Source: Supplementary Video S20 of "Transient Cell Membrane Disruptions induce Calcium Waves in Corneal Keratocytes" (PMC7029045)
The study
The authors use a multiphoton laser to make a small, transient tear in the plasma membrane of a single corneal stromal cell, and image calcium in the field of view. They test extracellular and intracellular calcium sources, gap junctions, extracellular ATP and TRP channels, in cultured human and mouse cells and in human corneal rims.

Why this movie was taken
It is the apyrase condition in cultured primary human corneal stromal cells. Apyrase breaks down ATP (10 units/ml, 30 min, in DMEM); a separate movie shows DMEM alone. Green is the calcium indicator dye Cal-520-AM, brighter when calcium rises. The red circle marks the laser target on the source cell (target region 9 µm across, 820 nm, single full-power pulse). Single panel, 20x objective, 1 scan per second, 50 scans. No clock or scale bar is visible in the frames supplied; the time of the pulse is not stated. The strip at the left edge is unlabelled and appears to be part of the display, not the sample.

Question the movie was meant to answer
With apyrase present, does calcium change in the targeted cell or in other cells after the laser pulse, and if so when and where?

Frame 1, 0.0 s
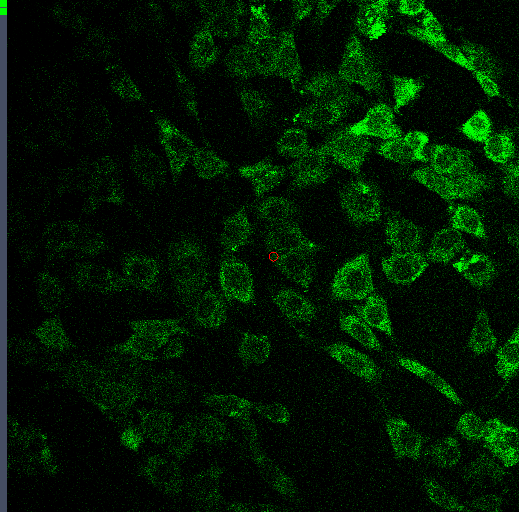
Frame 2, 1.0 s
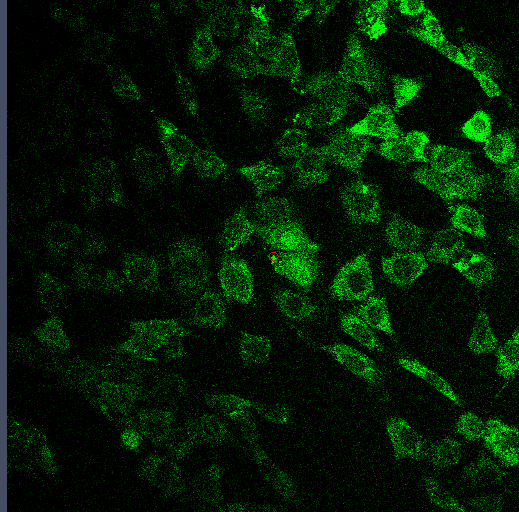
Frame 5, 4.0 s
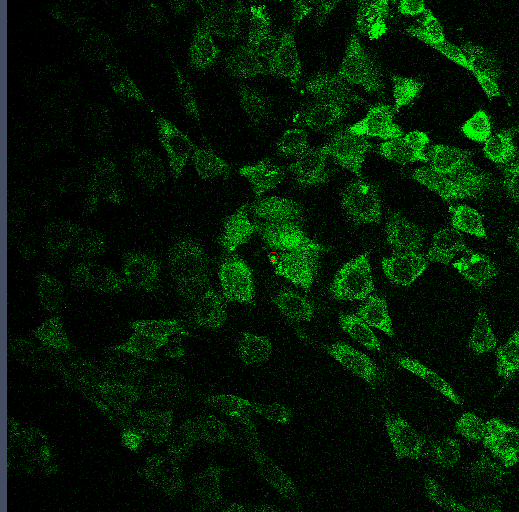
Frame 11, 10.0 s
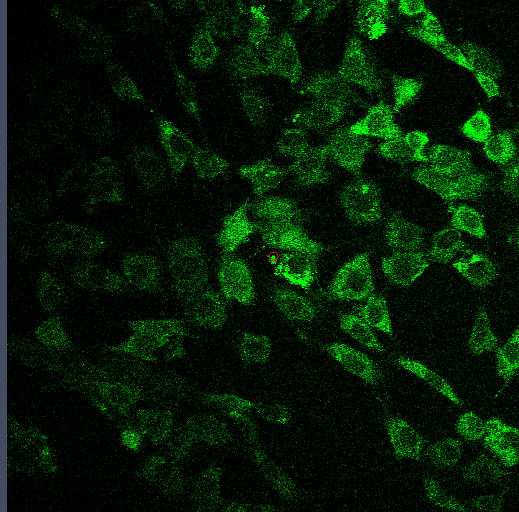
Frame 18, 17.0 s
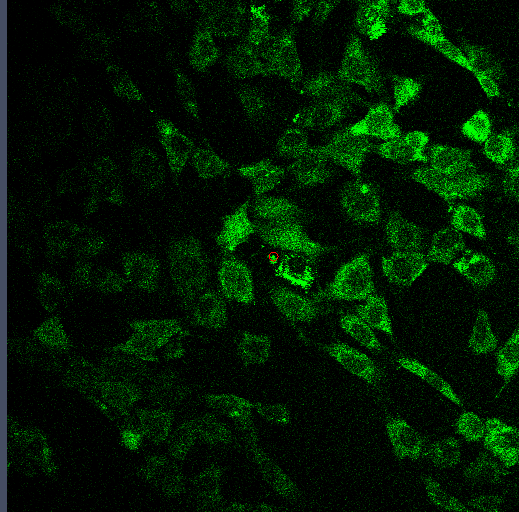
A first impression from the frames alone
Granule brightening spreads through the wounded cell from the tear while its cytosol dims. Seen: the first bright granules sit near the target at about 4 to 5 s. The bright band then lengthens along the margin to the far end by about 8 to 10 s, while diffuse Cal-520 falls. The notes record the final crescent but treat its formation only briefly. Inference: a front crossing most of the cell in about 5 s, lagging the cytosolic peak by several seconds, could be organelle calcium uptake (mitochondria or ER) moving out from the tear. It could also be a front of cytosolic dye loss that unmasks dye already held in organelles, but the granules end far brighter than anything in this cell at rest, so unmasking alone seems insufficient. Dye precipitating or binding to damaged structures is a third option.

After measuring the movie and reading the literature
Bright specks spread through one laser-torn cell
In one laser-torn corneal cell, the even calcium glow fades while a crescent of bright specks beside the nucleus lights up over several seconds, starting near the tear; the specks may be organelles filling with calcium, but that was not tested.

First, the limits. This is one cell. None of five other movies repeats it, and one dye channel cannot name the organelle or the cause; the tests that could (organelle marker, targeted calcium sensor, uptake block, death dye) do not exist in this paper.

When the laser tears this corneal stromal cell, dye lights up the whole cell within one scan. The even glow then fades, and a granular crescent beside the nucleus becomes the brightest thing in the cell. That much is seen. The crescent goes from 42 at rest to 107-118 at 1-3 s and 190 at 10 s, then holds, while the nuclear region falls from 145 to about 20, slightly under its resting 26.

The spread is seen too, with less certainty. At 6 s, 38% of pixels in the near half are saturated against 9% in the far half; by 10 s both are at 51%. Leaving out the first 5.6 px, half-rise is later further along, 0.117 s per pixel (0.047-0.176). I chose that exclusion after seeing that the first bin fills slowly. With all bins kept, three of four binnings give an interval that includes zero, and a column-wise version was not monotonic. So: roughly from target side to far end within about 3 s, no firm speed.

Fading cytosol alone does not account for it. Granules end at a median of 183, against a resting maximum of 90, and the source regions that dim in S1, S2 and S26 show 0, 0 and 4 late-brightening granular pixels against 182 here. S15 and S19 are too saturated to judge. The spot in the laser circle is bright at once and flat, a separate event.

My best guess, at about 45%, is dye trapped in perinuclear organelles reporting calcium loading while cytosolic dye leaks from a badly sealed tear. S1, with calcium in the medium, also dims but shows no crescent, which counts against a general response. Dye condensing on damaged material in a dying cell (30%) and organelle clustering (15%) remain open.

The paper does not report it: Figs 1, 7 and 8 and the text measure neighbours, the Fig 7 still precedes the crescent, and the supplement is legends only. The nearest known case is a mitochondrial calcium wave from laser wounds in worm epidermis, about 7 um/s. What is left as new is one sighting in a human stromal cell. Its practical message is caution: this source cell may have been lastingly damaged, not transiently torn.

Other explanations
1. Dye binding to, or condensing on, coagulating material in a dying cell, about 30%. For: bright, granular, no decay for 40 s, cytosol emptied; summed signal of the cell region is 104-116 (thousand units) at 4-13 s while granule share goes from 0.25 to 0.45, as transfer would give. Against: saturation makes that sum unreliable; a perinuclear crescent is not specifically predicted. Not excluded.
2. Unmasking by cytosolic dye loss as sole cause, under 5%. Smoothed resting maximum in the cell is 90, late granule median 183. It may add contrast.
3. Organelle clustering, collapse or local focus change, about 15%. For: perinuclear, about 2 px late shift. Against: under 1 px shift during onset, neighbours unchanged.
4. Laser-made autofluorescence or bubbles, about 5%. The spot inside the circle is bright from 1 s and flat, unlike the crescent.
5. Apyrase dependence: cannot tell; absent in mouse apyrase S26.

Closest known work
Nearest: PMC13655164 (opened in passages). Laser wounding of C. elegans epidermis gives a mitochondrial calcium wave from the wound at about 7 um/s in wild type. Same: a signal spreading from a membrane wound over seconds. Differs: worm epidermis, targeted sensor, organelle colocalisation, mutants. Left as new here: only the sighting of a granular front with an untargeted dye in one human stromal cell, organelle unknown.
PMC7895973 (opened in passages): laser tear in MCF7 cells, calcium and hole-closure model; names SERCA and MCU as removal routes; no granule front in passages read.
PMC7771078 (opened in passages): laser-killed cardiac cells with Fluo-4; gradual depletion of signal in the ablated cell, as here; no granule front in passages read.
PMC7044169 (abstract only): wound-triggered mitochondrial fragmentation, calcium-dependent.
PMC11633230 (abstract only): calcium disruption and necrosis with ER and mitochondrial fragmentation.

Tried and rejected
First granule mask included the upper cell; cleaned. Column-wise granule-minus-cytosol timing was non-monotonic (6.9, 7.9, 5.5, 6.5, 7.1, 8.7, 7.7 s). All-bin front speed of about 17 um/s rejected, interval through zero. Re-test with 3, 4 and 6 bins: robust only without the first 5.6 px. Texture scores in other movies used merged masks and were replaced by a direct late-brightening count. Searches for trapped-dye or laser-rupture granules found no direct match.

